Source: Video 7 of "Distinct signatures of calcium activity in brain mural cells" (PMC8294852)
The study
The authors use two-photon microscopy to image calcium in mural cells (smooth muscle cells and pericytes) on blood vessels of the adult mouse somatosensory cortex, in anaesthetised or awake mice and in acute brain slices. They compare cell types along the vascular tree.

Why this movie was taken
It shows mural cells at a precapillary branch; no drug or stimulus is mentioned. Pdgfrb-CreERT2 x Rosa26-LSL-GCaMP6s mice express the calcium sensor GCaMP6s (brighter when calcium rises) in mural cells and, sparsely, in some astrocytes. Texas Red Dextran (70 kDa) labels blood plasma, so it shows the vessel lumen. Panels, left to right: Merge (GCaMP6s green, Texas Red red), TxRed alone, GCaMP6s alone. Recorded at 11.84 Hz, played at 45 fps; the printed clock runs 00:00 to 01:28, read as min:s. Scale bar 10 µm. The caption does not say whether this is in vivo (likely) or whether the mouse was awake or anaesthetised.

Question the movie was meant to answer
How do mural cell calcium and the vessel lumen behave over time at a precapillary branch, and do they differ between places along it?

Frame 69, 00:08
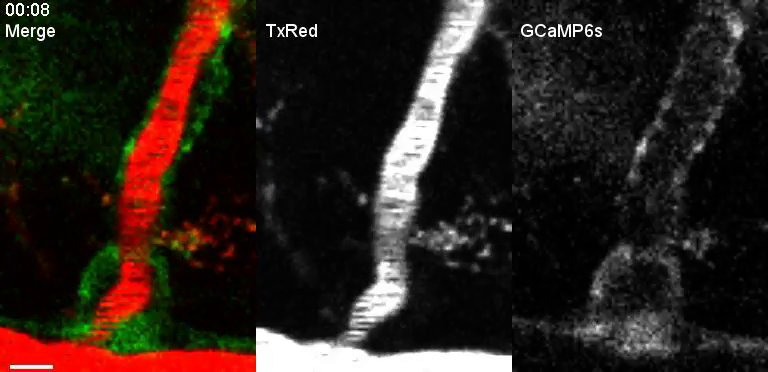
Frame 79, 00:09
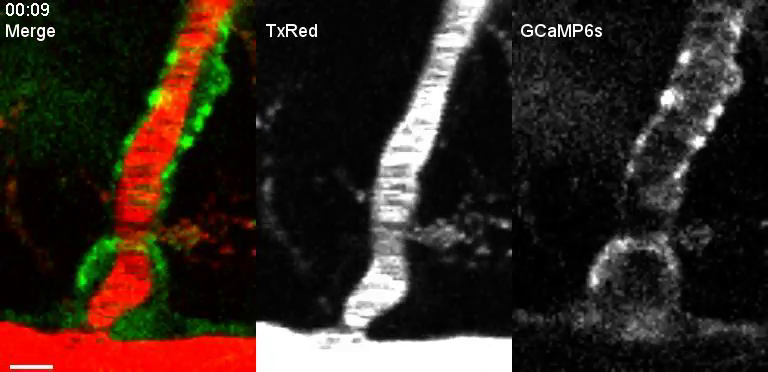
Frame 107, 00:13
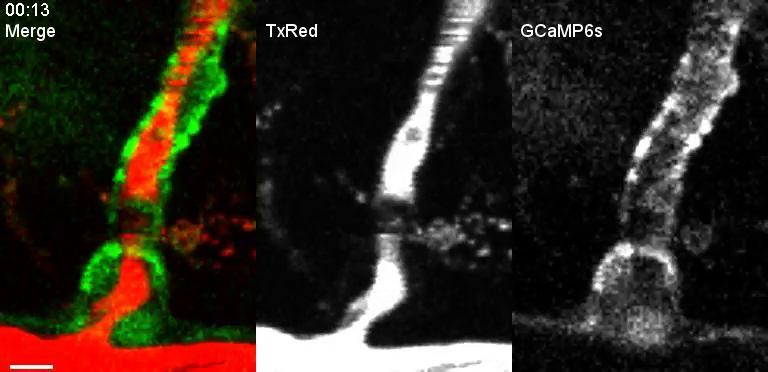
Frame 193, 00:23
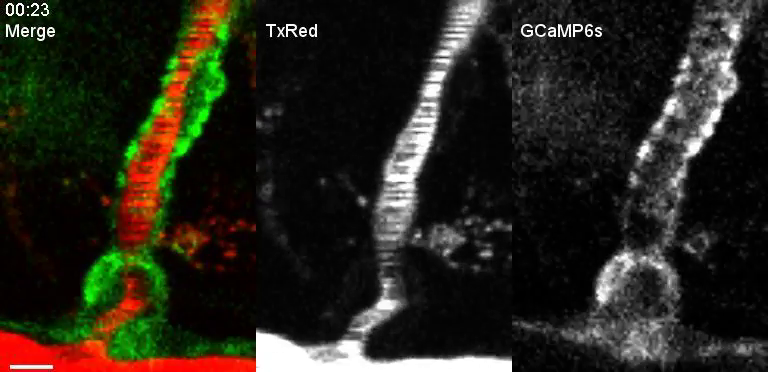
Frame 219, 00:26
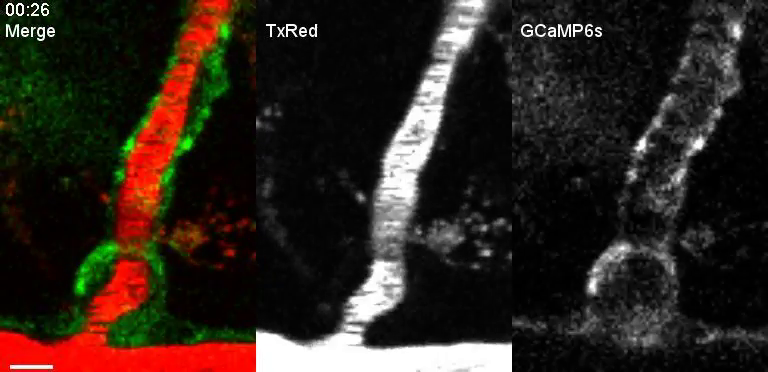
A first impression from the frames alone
The arch closes slowly but snaps open within about a second. Seen: narrowing takes several seconds (about 2 to 6, 47 to 51 and 73 to 77 s), whereas the lumen goes from shut to roughly 8 to 10 µm within one to one and a half seconds at about 8, 56 to 57 and 78 to 79 s. Known: smooth muscle usually relaxes no faster than it contracts, so simple dephosphorylation does not obviously give this asymmetry. Inference: the arch may have a mechanical instability. At small radius, wall tension holds it shut until tone falls below a critical opening level, then rising radius and inflow make opening self-reinforcing. That would make the sphincter a switch, not a smoothly graded valve.

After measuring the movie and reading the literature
A brain vessel gate shuts slowly, opens fast
In one brain vessel branch, the entrance narrowed over two to three seconds and reopened in about one in all five cycles where it nearly or fully shut, just after calcium in its wall began to fall; why is untested.

The test that would settle the switch idea, imposed pressure with labelled blood cells, cannot be run on this movie. What follows separates what is seen from what is guessed, for one vessel.

Seen: the branch mouth, ringed by GCaMP-positive mural cells, goes through nine constrictions. In the five deep ones the lumen took 1.5-3.3 s to fall from 8 to 4 µm and 0.8-1.0 s to return, five of five. Over all nine, seven opened faster than they closed and the two shallowest did not, although one of those two was also faster in a narrower window, and depth does not significantly predict asymmetry. The pattern exceeds a phase-randomised null for the lumen and for the outer wall, which needs no dye. The first reader's observation stands.

Three of three full closures ended in one step of 4-7 µm within about 0.25 s; two of two near-closures opened smoothly. The end of closing was abrupt in two of three, and flickering in the third.

Why? Arch calcium begins to fall before six of six reopenings, so relaxation comes first. The right parent wall and the downstream lumen have the same lopsided waveform, which suggests a partly shared drive, though the left parent wall does not show it clearly and the parent leads the arch only once in six. A thick wall also turns small outer movements into large luminal ones.

I tested whether a smooth, delayed response to calcium is enough. It came close to the opening step in three of three partial cycles but predicted only 2.0-2.3 µm in the three shut cycles, against 4.1-7.3 µm seen. That favours something extra at full closure. It is not proof: the model explains only 47% of the variance, very thin lumens are invisible to the dye, and a dim rounded body sits at the mouth during one closure, with a brief re-blockage at frame 573. Flicker between 0 and 3 µm at steady calcium also speaks for passing cells. Against a pure plug, GCaMP fills the arch centre in all three shut periods.

Two other movies show no closure, so they cannot test it; asymmetry there is weak, above null at one of three positions.

The paper mentions this video only generally, and none of the figures I opened plots closure or rates. Cortical precapillary sphincters and critical closing are known. What seems new is this waveform with calcium in one branch. A true mechanical switch I put near one in five.

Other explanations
1) Local mechanical instability (critical closing/opening), ~25%. FOR: one-step opening in 3 of 3 full closures, none in partial ones; the smooth calcium model fails in just those three; arch ahead of most parent dilation in 3 of 3; calcium lower at opening than closing (63 vs 53; 65 vs 41; 56 vs 45). AGAINST: final closure abrupt in only 2 of 3; lumen flickers 0-3 µm at nearly constant calcium (frames 421-423, 449-451, 593-621), which fits passing cells better than a two-state wall; moderate cycles are asymmetric without closing; loops occur in shallow cycles; delay alone gives loops; filtered calcium at onset is not one value (50-63); calcium model fits poorly overall.
2) Release of a cell plug, ~15% as main cause, probably contributing to the single-step jump. FOR: a dim rounded body at the mouth in frames 57-63, mouth blocked again at 573, dark gap in an 8 µm lumen at 33-41. AGAINST: outer wall shows the slow/fast pattern; centre GCaMP is 0.59-0.60 of rim in 3 of 3 shut periods vs ~0.1 wide open.
3) Detection limit (small lumens fall below threshold): enlarges the 0->4-7 µm steps; cannot make the asymmetry, which is present in the outer wall.
4) Drift, splices, clock error: tissue shift SD <1.4 px, no repeated frames.

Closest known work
Nearest opened: PMC6971292 (passages), precapillary sphincters at this site in mouse cortex, contractile, constricting after spreading depolarisation, collapsing 14-20 min after cardiac arrest; the passages read show no spontaneous close-and-reopen cycles or rate asymmetry. PMC12941644 (passages) reviews Burton and Nichol 1951: tone-dependent snap closure below a critical pressure; same mechanism as proposed, no single brain vessel with calcium in the passages read. PMC12634987 (term search): sphincters widen ~30% in a few seconds on stimulation (abstract). PMC8294852 (source, passages read): inverse calcium and diameter. PMC10495839, PMC12340613 not opened: capillary stalls, the plug rival. Left as new: the spontaneous slow-narrowing, fast-reopening waveform of one such branch mouth with simultaneous calcium, three times from full closure.

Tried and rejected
Threshold artefact as cause of asymmetry: rejected. Unique to arch: rejected, right parent wall and downstream lumen also skewed. Opening without calcium change: rejected, 6 of 6 preceded by a fall. Asymmetry in every cycle: rejected, 7 of 9. Asymmetry strictly set by closure depth: not shown, p = 0.17. Single calcium threshold for opening: not shown, 50-63. Smooth delayed calcium as the sole cause: insufficient for shut cycles, but the model fits poorly (R2 0.47). Plug with wide-open wall: not favoured.

